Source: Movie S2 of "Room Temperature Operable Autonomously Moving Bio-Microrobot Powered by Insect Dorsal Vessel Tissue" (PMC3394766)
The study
The authors excise the whole dorsal vessel tissue (DVT) from larvae of the moth Ctenoplusia agnata (called inchworms in the paper), culture it in TC-100 medium with 10% serum at 25°C, and mount it on a PDMS silicone microstructure carrying two rows of micropillars. They test whether the tissue can serve as an actuator for a small legged device.

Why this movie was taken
It is part of the description of how the DVT is assembled on the microstructure. The tissue was put on under some tension, with its two ends tacked onto micropillars and the mid-region not stuck to them. No stain or fluorescent reporter is described; this is a single colour microscope view of the long dark tissue, and the round bright spots at the right edge are probably micropillars. No electrical or chemical stimulation is described. Scale bar 500 µm. The frame interval, playback speed and age of the culture are not given.

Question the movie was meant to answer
What, if anything, does the free mid-region of the tissue do when both ends are fixed, and in what manner?

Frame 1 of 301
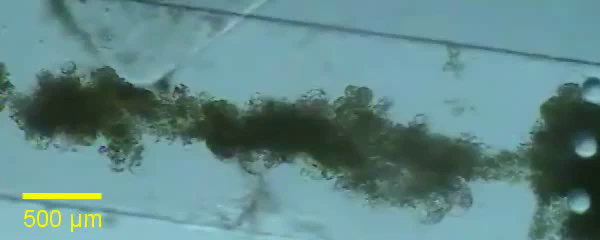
The tissue is a moth larva's dorsal vessel, the insect heart and aorta, now suspended as a living cable. In the animal, a thin tube of striated muscle cells squeezes hemolymph forward, usually in travelling waves, while alary muscles and elastic strands hold it to the body wall and help it refill. In other insects the beat is myogenic: the muscle depolarises rhythmically, calcium enters and is released from internal stores, actin and myosin shorten the wall, and nerves and hormones only adjust the rate. An excised vessel in medium could therefore beat without stimulation. With its ends held, shortening should appear as tension and displacement of the free middle, and the experiment asks whether and how that happens.

Here the vessel spans over 3 mm up to a dense mass around the presumed micropillars. Its muscle wall cannot be resolved, because opaque clumps and rounded, translucent lobules coat it, probably fat body and pericardial cells carried along in the dissection. The tissue narrows to thin bridges between clumps and beside the pillars, where force must pass through little material. The cable runs fairly straight, consistent with mounting under tension. One still cannot show whether the muscle is contracted, relaxed or even active.

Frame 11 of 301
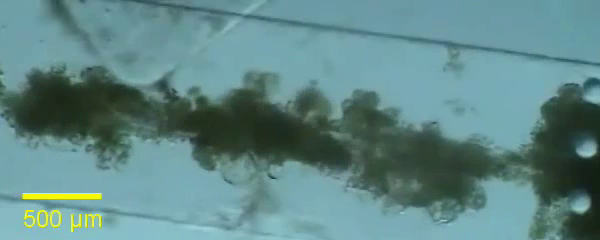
The vessel's free middle is now moving, most likely through its own muscle. The pillars and channel edges stay still, so stage drift cannot explain it. The tissue sets off at once, travels steadily and is slowing by the end. The far and central clumps shift roughly 80 µm away from the pillars, while the clump beside the pillars moves some 45 µm toward them and its thin bridge looks shorter and denser. The junction between the central and nearest clumps is therefore being drawn open. With the ends held, a stretch that shortens must lengthen another, so either muscle near the ends is contracting or the middle is relaxing from an earlier contraction.

The cable also seems to roll or lift: lobules swing out along its upper edge and blur while the pillars remain sharp. Uneven shortening around the tube wall could twist it this way, with the passive lobules carried along. Without a return movement, neither a beat nor a travelling wave is established, and passive recoil or flow in the medium remains possible.

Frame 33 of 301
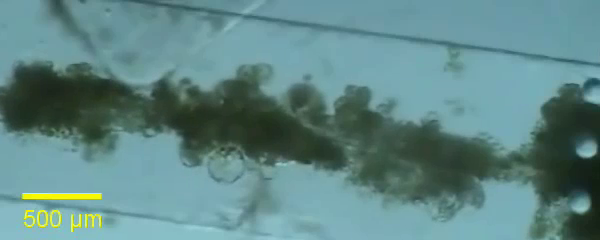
The vessel is still being drawn out, in a slow one-way movement that is fading and shows no return stroke yet. Displacement is graded: the far clump travels about 85 µm from the pillars, the central clump and the upper lobules beyond it only about half as far, and the lower edge of the nearest clump hardly at all. The bridge shortens by another 25 µm or so in the first half of the interval and then stops.

A pull from muscle beyond the field should stretch that bridge along with the rest. Its shortening instead suggests that tension along the cable is falling, so the visible muscle is probably relaxing while the bridge springs back. Contraction beside the pillars, or some added pull from beyond the field, remains possible.

The cable also shifts sideways by a few tens of micrometres and keeps rolling: a translucent lobule under the central clump comes out as a complete sphere, and lobules on both edges change their outlines. Fat-like lobules have no muscle, so the tube beneath is probably turning them.

Sustained travel argues against a brief twitch, but without a frame interval, one phase of a slow beat and passive creep both remain possible.

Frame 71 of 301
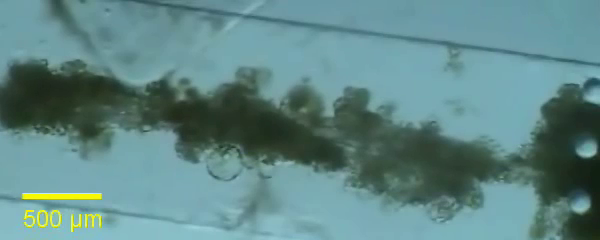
The vessel's slow pull has run down, and the cable now rests near a new mechanical balance. The far clump creeps only about 30 µm further from the pillars, mostly early in the interval, then stays put. The central clump moves perhaps 10 to 15 µm, and the bridge at the pillars scarcely changes. Small shifts among the lobules suggest a last trace of rolling.

This fading approach to a plateau fits muscle in the visible span relaxing after an earlier contraction, as calcium is cleared and cross-bridges detach. The mounting tension would then stretch it back, probably standing in for the missing alary muscles and elastic strands. A contraction held beyond the field would also give a plateau, so the two remain unresolved.

The halt weakens steady creep or flow as explanations. The pause could be the rest between beats, as in other insect hearts, but no reversal has yet shown a cycle.

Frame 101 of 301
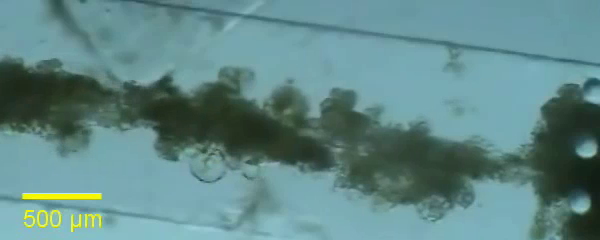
The vessel has started a second pull after its pause, which strengthens the case for spontaneous, intermittent muscle contraction. It stays nearly still for about two thirds of the interval, then moves abruptly, quickens over a few frames and is already easing at the end. The far clump shifts roughly 140 µm from the pillars, the central clump about 105 µm and the nearest clump about 60 to 80 µm. The bridge between that clump and its anchor now lengthens, whereas it shortened during the opening movement.

Since the visible span and its bridge lengthen together, tension is probably rising because muscle beyond the field shortens, with the nearer tissue acting as a series spring. A pacemaker depolarisation there, triggering calcium release, would explain the sudden start. Relaxation of visible muscle fits poorly: a release from rest would require it to have stayed contracted through the pause, and should slacken the bridge.

Fresh lobules emerge along the edges, so the cable is rolling again. It has not returned, so a full beat is still unproven.

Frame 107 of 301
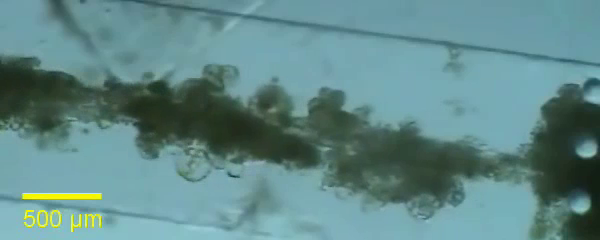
The vessel's pull comes in two steps: the first had eased, and a second, stronger burst now takes over, as expected if active contraction is being added rather than a stretched cable settling. The tissue moves slowly for three frames, then about three times as fast, and has just passed its top speed. The central clump is about 95 to 100 µm further from the pillars, the far clump about 135 µm and the nearest about 65 to 75 µm, with no return stroke. Muscle beyond the field is probably recruiting a further stretch of tube, or firing again before it has relaxed; synchronous relaxation of visible muscle remains an alternative.

The tissue lengthens unevenly. About half of the added length appears between the nearest clump and the pillars, mainly around the thin bridge, with a smaller share between the far and central clumps. These narrow parts probably act as the compliant springs, while the bulky clumps are mostly carried along. The far and central clumps also rise some 15 to 40 µm, and edge lobules turn into and out of view, so the cable continues to roll.

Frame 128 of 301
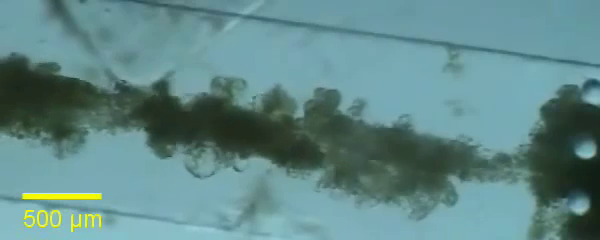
The vessel has made its first return stroke, so pull and recovery now form a reversible cycle, best explained by muscle contracting and relaxing. The second pull slows as the central clump travels about 90 µm further from the pillars. After a brief turning point the tissue moves back, slowly at first and then sharply. The central clump returns roughly 140 µm and the far clump about 230 µm, but the nearest only about 25 to 50 µm.

This gradient means the visible span is shortening. In the slow phase the shortening lies mainly toward the far clump and its link. In the final rush it becomes steepest where the central clump meets the nearest one, and the sphere partly turns from view as the cable rolls. The rush is faster than the preceding pull, and the bridge by the pillars stays almost fully stretched through it, so tension has not collapsed. Visible muscle is therefore probably contracting while muscle beyond the field yields, as a travelling or alternating contraction would produce; elastic recoil alone now fits less well. My earlier preference for a purely off-field motor is therefore weakened. Repeated beating and a regular rhythm are not yet shown.

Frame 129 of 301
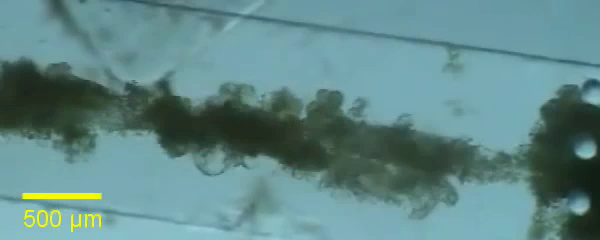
The vessel's return stroke is now at its fastest, and the shortening has probably moved into the muscle running through the central clump. In one frame step, the far clump and the far end of the central clump both jump about 70 µm toward the pillars. Lobules further along move about 55, 30 and 12 µm, while the nearest clump and its bridge hardly move. The link that shortened earlier is therefore carried along almost unchanged.

This distribution favours active contraction over pure elastic recoil: the second pull lengthened mostly the bridge by the pillars, so simple recoil should shorten that bridge most. My earlier view that the bulky clumps are mostly passive needs correcting, because the central one seems to contain working muscle. A shift in the shortening zone would suit contraction spreading from cell to cell, but one step cannot establish a wave. The far clump also drops while the translucent sphere rises about 20 µm, so the cable is still rolling.

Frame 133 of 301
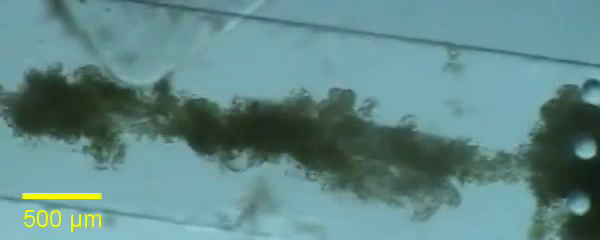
The vessel's contraction has passed its peak speed and is probably nearing its shortest length for this stroke. The far clump travels about 185 µm toward the pillars, in steps that shrink from roughly 60 to 35 µm. Muscle slows this way as it shortens against rising load, here perhaps the stretching of its own tissue beyond the field; fading activation would look similar.

The far end of the central clump moves with the far clump, but lobules nearer the pillars move only about 120, 80 and 15 µm, and the bridge stays nearly still. Shortening is therefore concentrated in the near half of the central clump and its junction with the nearest clump, a stretch that loses roughly a sixth of its length, while the link is mostly carried. This supports working muscle there. The zone is also shifting: the near end of the central clump did most of its shortening by the previous frame or so, whereas tissue just beyond the junction is shortening fastest now, two or three frames later. Such an order suits contraction spreading toward the pillars, although uneven load could also delay the far side of the junction.

A thin strand now enters view behind the far clump, so the cable continues as another narrow bridge, probably being stretched. Upper lobules and the sphere tuck into the central clump as the tube bunches and rolls.

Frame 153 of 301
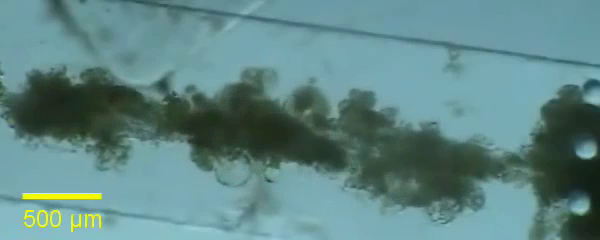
The vessel finishes its shortening stroke and begins to relax, but unevenly along its length. The far clump moves another 110 µm or so toward the pillars, halts, then drifts back about 90 µm.

Around this turning point the tissue splits its motion. The central clump's sphere retreats about 130 µm from the pillars, while the nearest clump advances roughly 150 µm, a third of it before the turn. Its thin bridge, held stretched through the whole stroke, now shortens by about 60 µm. The junction between the clumps stretches and light gaps open, whereas the link to the far clump shortens.

The junction is the same stretch that has just shortened most, so its muscle is probably the first to relax. It seems to yield from the central clump's side toward the nearest clump, roughly the order in which it contracted. As it slackens, tension along the cable falls and stretched tissue on both sides can spring back. Contraction reaching the bridge last would look similar and would complete a travelling wave, which remains unproven.

Rolling quickens with this switch: lobules swing out above the central clump, consistent with uneven tension around the tube wall.

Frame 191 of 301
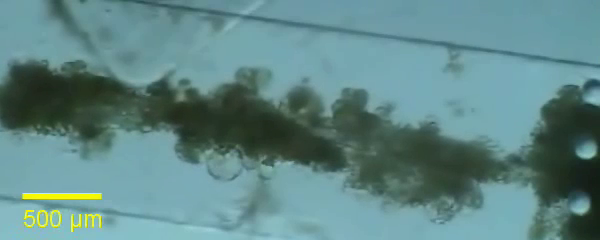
The vessel is now relaxing and being stretched back out, and the movement fades into a rest like the one after its first slow pull. The far clump drifts about 105 µm further from the pillars, most of it in the first half of the interval, then almost stops. The far end of the central clump follows by roughly 60 µm, and its sphere and the lobules beside the junction by 45 to 50 µm. The nearest clump's lower edge shifts little, and its bridge shortens slightly more and then stays short.

Lengthening now lies mainly in the link and the far end of the central clump, with a smaller share in the far part of the nearest clump. The near end of the central clump had already given back its length when the junction opened, so relaxation is not simultaneous. As calcium falls and cross-bridges detach, mounting tension probably restores the rest, slowed by the tissue's viscosity. The sphere also rolls fully back into view, as it did in the first slow pull. This repetition makes that opening pull more likely the tail of an earlier beat, though sustained pull from beyond the field remains possible. No second contraction has appeared, so rhythm is still unproven.

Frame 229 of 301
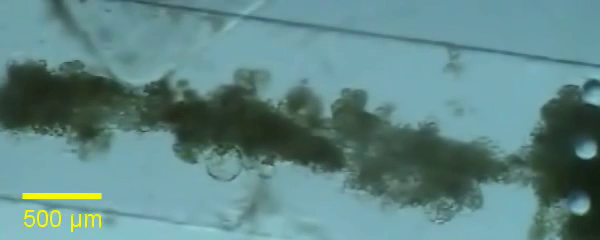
The vessel is at rest between strokes, with the last slow stretch almost spent. Across the whole interval the far and central clumps creep only about 10 µm further from the pillars, if that, while the sphere, the nearest clump and its bridge hold their places. Rolling has stopped too.

Most of the muscle is therefore probably relaxed, with calcium low and mounting tension balanced by the passive stretch of the wall. The bridge by the pillars has not lengthened again; residual contraction there is possible, but so is a new elastic balance after the last stroke.

This stillness argues against flow or vibration as the driver, since either should keep nudging free tissue. It fits a myogenic heart that pauses between bursts of activity. The rest has already lasted about as many frames as the first plateau, possibly more, but without another stroke its timing cannot show whether the beat is regular.

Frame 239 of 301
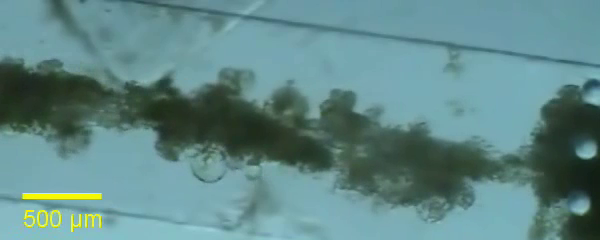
The vessel has begun a third pull from rest, and this one closely repeats the second, so spontaneous repeated contraction is now the best explanation. It starts almost imperceptibly, quickens within a few frames, and has begun to ease while still travelling, just as the first step of the second pull did. The far clump shifts about 130 µm from the pillars, the central clump about 95 µm and the nearest about 50 to 70 µm, nearly the same gradient as before. The bridge by the pillars takes up much of the stretch again, after staying short through the rest.

As the whole visible span lengthens, muscle beyond the field probably shortens first each time. A fixed pacemaker there would do this, though in insect hearts pacemaking is not thought to be confined to one specific area (PMC11213956). The beat may then reach the visible muscle later, but that stroke has not recurred yet.

About 140 frames separate the two onsets, and the opening pull fits the tail of an earlier beat at that spacing. One measured interval hints at rhythm but cannot prove regularity.

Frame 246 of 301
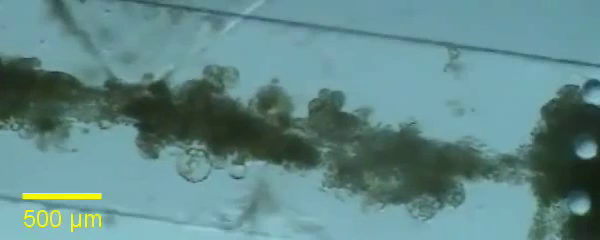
The vessel's third pull has entered its second step, and it follows the second pull almost step for step. The tissue is slow for the first few frames, as the opening step fades, and then moves more than twice as fast over the last three. The central sphere ends roughly 95 µm further from the pillars, the far clump about 135 µm and the nearest about 65 µm, with no return stroke yet. The same two-step pull about 140 frames after its counterpart favours a repeatable contraction, probably driven beyond the field by two stretches of muscle recruited in turn or by two closely spaced activations.

The nearest clump's movement against fixed pillars again stretches the bridge, by about 30 µm at its middle. Tissue between the sphere and the lobules beside the nearest clump also lengthens by some 20 µm. Having shortened most in the last return stroke, this part now yields, as relaxed muscle pulled by contracting neighbours would. Such stretch may preload its filaments, or even help trigger its own contraction, but only a second return stroke would show whether visible muscle follows each pull.

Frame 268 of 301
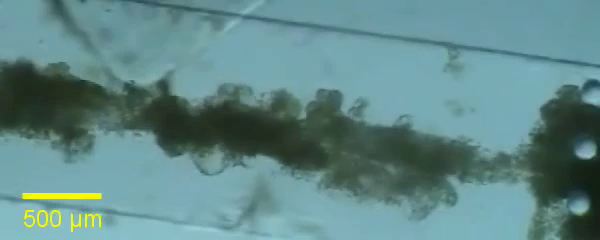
The vessel's visible muscle now contracts after the pull for a second time, which is the test my last note asked for. The pull fades as the central sphere moves another 95 µm or so from the pillars. The tissue then turns slowly, the far clump drifting back about 80 µm but the sphere only about 40 µm, so shortening begins toward the far end. It snaps toward the pillars in the last four frames: the sphere by roughly 160 µm, the far clump by about 205 µm.

The nearest clump returns only about 40 µm, so shortening in the snap lies mainly in the central clump and its junction with the nearest one, not in the stretched bridge. That favours active muscle over simple recoil. The sphere half turns under the cable, as in the earlier stroke.

Pull and return both recur about 140 frames after their counterparts, so a fixed sequence along the tube is likely, perhaps conducted excitation or a stretch response. Regularity still rests on one measured period.

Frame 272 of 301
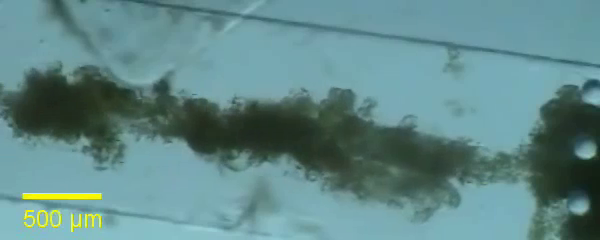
The vessel's visible muscle is nearing the end of its second contraction, which repeats the first almost step for step. The far clump moves about 190 µm toward the pillars, in steps that shrink from roughly 60 to 30 µm. The far end of the central clump keeps pace, while lobules beside the junction move about 80 µm and the nearest clump's lower edge only about 20 µm. The bridge stays almost still.

Shortening is therefore again concentrated in the near half of the central clump and just beyond its junction with the nearest clump, with the link mostly carried along. The tissue past the junction again shortens slightly later than the central clump's near end. Matching speed, place and order about 139 frames apart suggest that the same muscle cells are activated to a similar degree each beat, as coupled cells with all-or-none excitation might be. The slowing probably reflects rising load from the thin strand re-emerging behind the far clump, or fading activation.

The sphere rises and tucks under the cable while the far clump drops, so the rolling also repeats. Full relaxation has yet to recur.

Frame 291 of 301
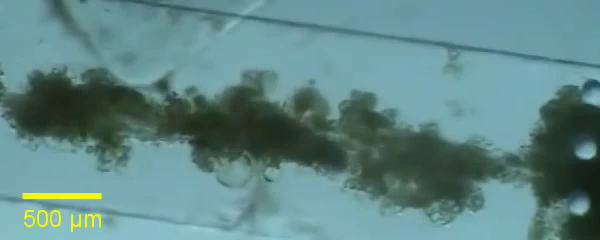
The vessel's central muscle has passed its peak contraction and is relaxing, with the same uneven ending as last time. The far clump moves about 110 µm further toward the pillars, stalls, then drifts back about 80 µm. As it turns, the central sphere begins a retreat of roughly 130 µm, while the nearest clump ends about 140 µm closer to the pillars and shortens its bridge. The junction between them stretches until light gaps open, and the link to the far clump shortens.

Junction muscle, which had just shortened most, is probably yielding as calcium falls, letting stretched tissue on both sides spring back; a contraction reaching the bridge last remains possible.

Lobules again swing out above the central clump as it rolls. Pull, contraction and split have now each recurred at about 140 frames, strengthening the case for a fixed, spontaneous beat sequence.

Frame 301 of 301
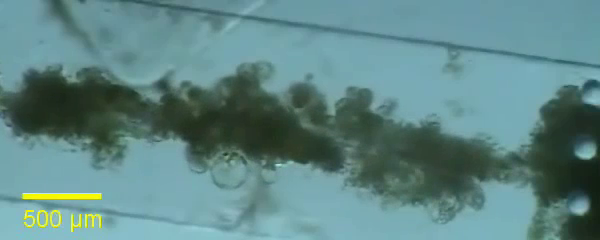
The vessel's central muscle is in the slow late phase of relaxation, being stretched back out as it was after the previous beat. The far clump and central sphere drift about 20 to 30 µm further from the pillars, while the bridge shortens by another 25 µm or so, as it also did early in the last recovery. Falling calcium and detaching cross-bridges probably let the central tissue be drawn out against its own viscosity as tension along the cable declines. Rolling continues: lobules above the central clump rise some 60 µm and the sphere comes out more fully.

The movie ends before this beat reaches rest. Even so, the free middle has pulled, contracted and begun to relax twice in the same order, about 140 frames apart, without described stimulation. This is best explained by spontaneous, intermittent beating of myogenic heart muscle, moving tissue by hundreds of micrometres. A pacemaker beyond the field and conduction along the tube remain inferences, and one repeat cannot establish a steady rhythm or its rate.

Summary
The dorsal vessel is the larva's tubular heart. Anchored at its ends, it turns muscle shortening into movement of its free middle, carrying its coat of probable fat body and pericardial cells along. At first its far and central parts drifted from the visible pillars while the bridge beside them shortened (frames 1–33), probably in the tail of an earlier beat, and it had nearly settled by frame 71. A pull away from the pillars began near frame 93 and came in two steps, fastest near frames 98 and 106. Muscle beyond the field most likely drove it, stretching the visible tissue and its thin bridge. The motion turned at frame 117, slowly at first. The near part of the central clump and its junction with the nearest clump then shortened sharply, fastest near frames 128–129. The stroke carried the far clump about 0.6 mm back by frame 140. Uneven relaxation followed, and the vessel was nearly still from about frame 191 to 229. The sequence recurred 139 frames later: pull from about frame 232, reversal after frame 255, relaxation under way by frame 291 and continuing at frame 301. Calcium-driven contraction with a pacemaker is the likely mechanism, but neither was seen directly.

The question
With its ends held, the free middle moves by itself, in intermittent, reversible strokes along its length. Each beat is a two-step pull away from the visible pillars, a faster return, slow relaxation and a rest, with rolling. Frames 93–191 show one sequence; frames 229–301 repeat it through early relaxation. The movie answers clearly that the tissue moves repeatedly without described stimulation. Contraction is the best explanation, since pillars stay still, rests argue against flow, and shortening concentrates in a particular stretch while the bridge stays taut. It answers only partly how: one full interval cannot establish regularity, absent frame timing prevents a rate, and the far attachment and possible pacemaker lie outside the field.

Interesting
First, the beat seems to pass toward the visible pillars. Tissue beyond the field pulls first; shortening then begins near the far clump, peaks at the junction, and reaches tissue just past it two or three frames later (frames 93–133 and 232–272). Conducted excitation or stretch activation could explain this. I am fairly sure of the order, unsure of the cause. Calcium imaging of the whole vessel, with small imposed stretches during rest, could separate them.

Second, the tube shortens lengthwise and rolls with each beat, although a heart must mainly narrow to pump. Obliquely wound fibres could do both; lopsided attachment could also cause rolling. Rolling is clear, its origin a guess. Phalloidin staining of the actin, and remounting the tissue rotated, would test this.

Third, the junction that shortens most is also the first to open, while the bridge and link beside it shorten (frames 140–153 and 280–291). This fits early local relaxation with recoil on both sides better than a damaged, passive weak spot, but contraction reaching the bridge last is not excluded. The repeat makes the event convincing, not its cause. Strain mapping with calcium imaging, then histology of the junction, could decide.

